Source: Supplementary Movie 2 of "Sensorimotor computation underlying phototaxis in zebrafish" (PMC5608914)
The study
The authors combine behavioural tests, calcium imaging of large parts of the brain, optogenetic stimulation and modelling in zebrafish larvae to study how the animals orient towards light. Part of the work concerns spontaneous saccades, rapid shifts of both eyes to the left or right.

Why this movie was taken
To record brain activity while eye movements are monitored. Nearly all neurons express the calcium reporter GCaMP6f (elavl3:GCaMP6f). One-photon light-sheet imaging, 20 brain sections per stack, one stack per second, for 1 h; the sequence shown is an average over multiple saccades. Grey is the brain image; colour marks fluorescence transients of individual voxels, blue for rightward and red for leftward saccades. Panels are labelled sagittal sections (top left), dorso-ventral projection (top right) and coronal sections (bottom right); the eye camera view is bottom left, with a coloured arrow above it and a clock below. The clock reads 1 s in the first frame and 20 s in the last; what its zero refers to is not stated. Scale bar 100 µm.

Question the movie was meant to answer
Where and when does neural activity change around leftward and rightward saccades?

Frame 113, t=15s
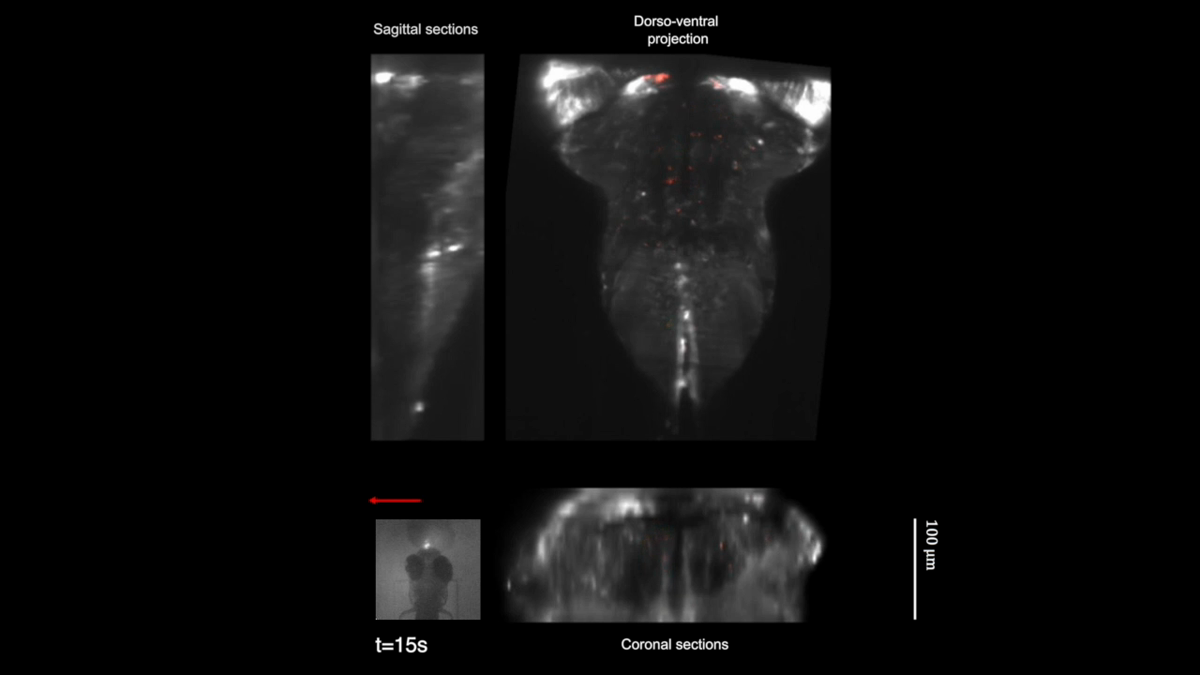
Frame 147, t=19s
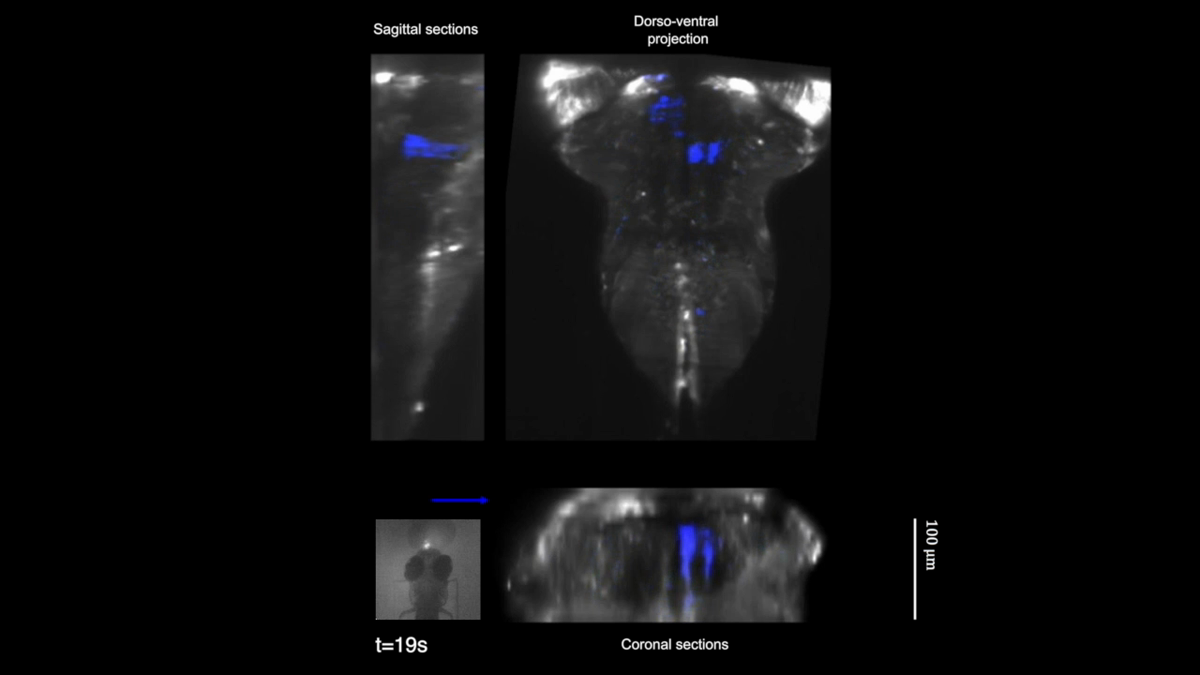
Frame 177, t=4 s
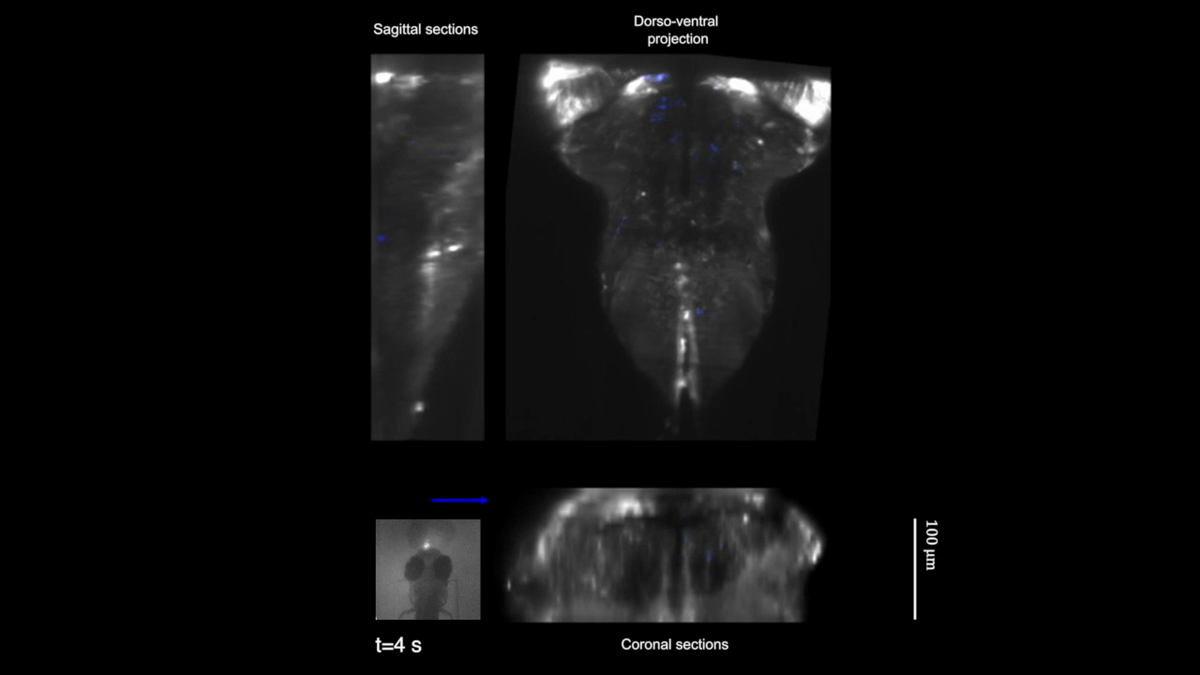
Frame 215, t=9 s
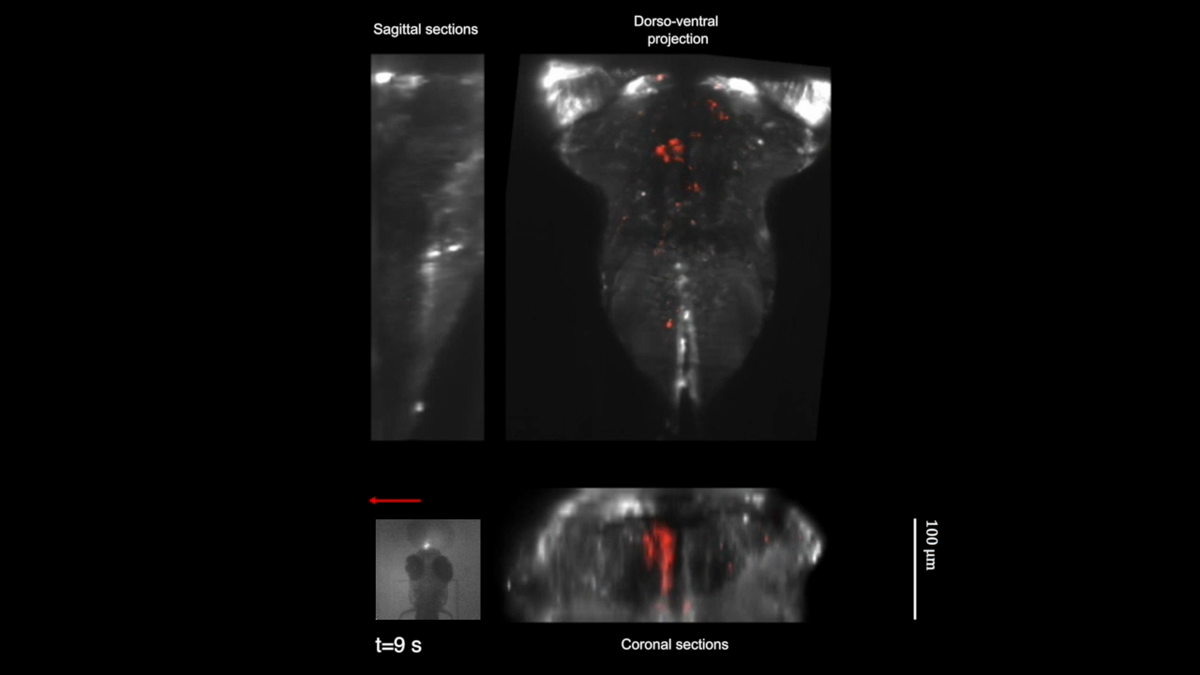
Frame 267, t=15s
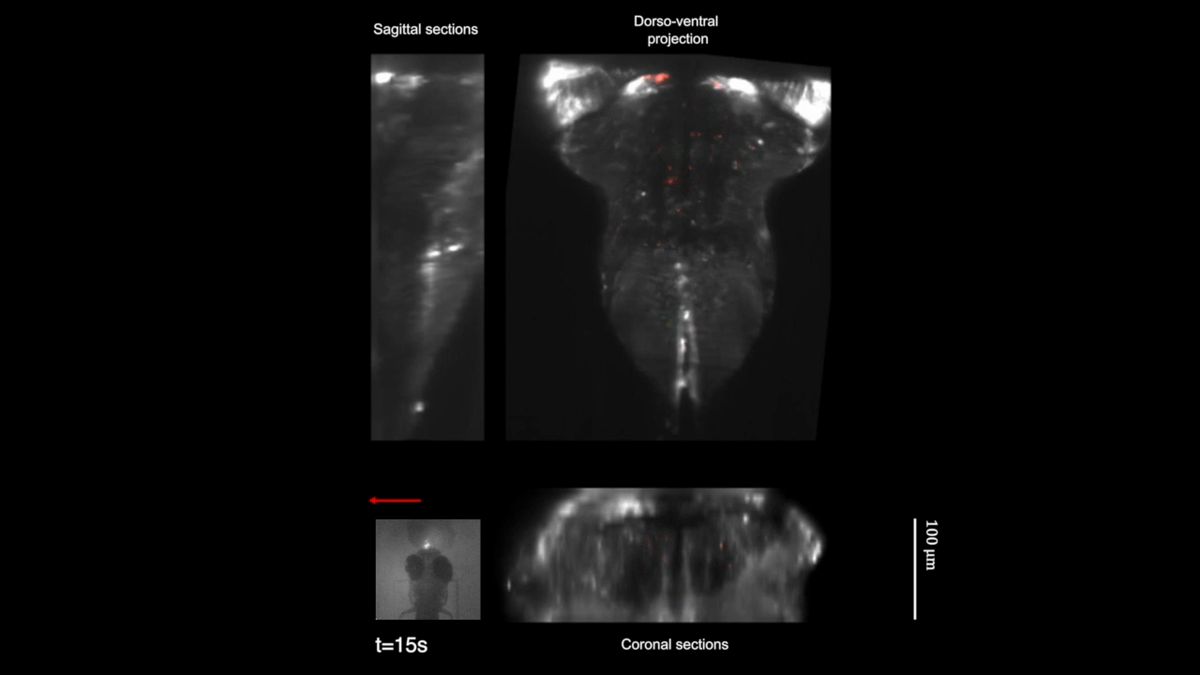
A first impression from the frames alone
A compact dorsal caudal group rises before the leftward saccade and expands at the switch. Seen: a small spot in the sagittal section, marked as rightward, grows from about 2 s to the last image before the reversal. The same place carries the leftward burst at 4 s and is almost gone by 5-6 s. Inference: a local build-up may recruit a burst pool. Its site differs from that of the group preceding the rightward saccade.

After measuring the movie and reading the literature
Early saccade-cell spot, probably already in the paper
In one averaged recording, a tiny spot at the top of the zebrafish hindbrain lights up one to two seconds before the leftward eye jump and bursts with it, probably one of the early-firing cell clusters the same paper already describes.

What cannot be settled comes first. The movie is one average of many saccades from one recording, replayed 13 times, so there are no single trials and no independent repeats. The side of the spot was tested and stays unresolved: the plane estimates scatter from column 656 to 698 around a midline near 686.

Within that average the observation holds. A small patch at the dorsal edge of the hindbrain is dark until clock 3 s, grows over two displayed levels, and becomes a burst about three times larger in area as the eyes flip leftward. It shrinks at 5 s and has gone by 6 s. The onset is 3 s rather than 2 s, a lead of about 1.3-2.1 s. The blue colour before the switch marks the phase of the cycle, not rightward tuning; the same box is far weaker at the rightward switch (6.6 against 80.7). It is the only early site in the sagittal panel, though five other small early sites appear in the dorsal panel. The neighbouring left burst column stays silent until the switch, which argues against general timing smear.

The probable explanation is already published by the authors. They describe two dorsal clusters in rhombomere 7, active 2-3 s before ipsiversive saccades, and plot their slow rise and jump in Supplementary Fig. 3a-c. Movie 3 has dorsal near-midline velocity-tuned voxels at a similar proportional distance behind the oscillator. Three measurements speak against a clean match. The lead is short. This plane shows no rise before rightward saccades (0 px), although the paper has a cluster for each direction. And the Movie 3 signal is faint on the left and nearly continuous with the main burst columns. I therefore put this identity at about 75%, and leave about 12% for another pre-saccadic group.

The reader's interpretation is partly supported. A local build-up before a burst is seen. That it recruits a burst pool is untested. The authors propose instead that these cells are released as the opposite oscillator falls silent; the right oscillator has faded by then in the movie, which is consistent but no test. Optogenetic stimulation of an rh7 control region evoked essentially no saccades. That is mild evidence against recruitment, since the light reaches through depth, but the region may not include this spot.

The nearest independent work, PMC8260785, found cells rising before spontaneous saccades, compared them at fixed durations and ablated them, mostly in rhombomeres 2-6, and cites this paper's rhombomere 7 rise as preliminary. Nothing new is established here.

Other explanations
1. A different pre-saccadic group, such as right-sided contraversive cells, or the dorsal tip of the main burst column. For: plane estimates from the better fits lie at or right of midline (689, 698); no mirror rise before rightward saccades; PMC8260785 finds 58% of such cells contraversive. Against: that paper's caudal cells are mostly ventral; the main left column does not rise early; side is unresolved. About 12%.
2. Timing smear: with one stack per second, a dorsal plane assigned late could leak the burst into earlier images. For: the lead is only two displayed levels. Against: no other sagittal site leaks, none does at the rightward switch, the left column does not. The authors interpolated before and after the saccade separately for the figure traces; whether also for the movie is not stated. About 8%.
3. Mixed intervals or secondary saccades in the average. For: no single trials in the movie. Against: the published averages excluded windows with another saccade and single traces in Supplementary Fig. 3b rise slowly. Not testable here. About 3%.
4. Display or tissue-motion artefact. For: thresholded overlay; absent from the dorsal panel. Against: it precedes the eye flip and is compact. About 2%.

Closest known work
PMC5608914 (source, opened) is nearest: dorsal caudal clusters rising before the saccade and bursting at it. Different or unsettled: lead 1.3-2.1 s against 2-3 s, one direction only, side unknown.
PMC8260785 (opened; 2021): single cells rising seconds before spontaneous saccades, compared at fixed fixation durations; ablation prolongs fixation. Differs: 77% in rh2-6, 58% contraversive, caudal ones ventral; it cites the dorsal rh7 rise of the source paper as preliminary.
PMC8209155 (opened, passages only): saccade-triggered averages distinguishing ramping from bursting cells.
Left as new: nothing established.

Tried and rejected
Treating 13 loops as repeats: one replayed average. Fixing the side: the spot is absent from the dorsal panel, and four plane estimates run from column 656 to 698 around a midline of about 686, so my earlier single figure of 2.5 px right was too precise. Finding the mirror rise before rightward saccades in the sagittal panel: none. Movie 3 as proof of identity: position only, weak on the left. A first loop-detection script read the wrong rows and found 0 loops, corrected in a check. Micrometre distances against the figures were not used.

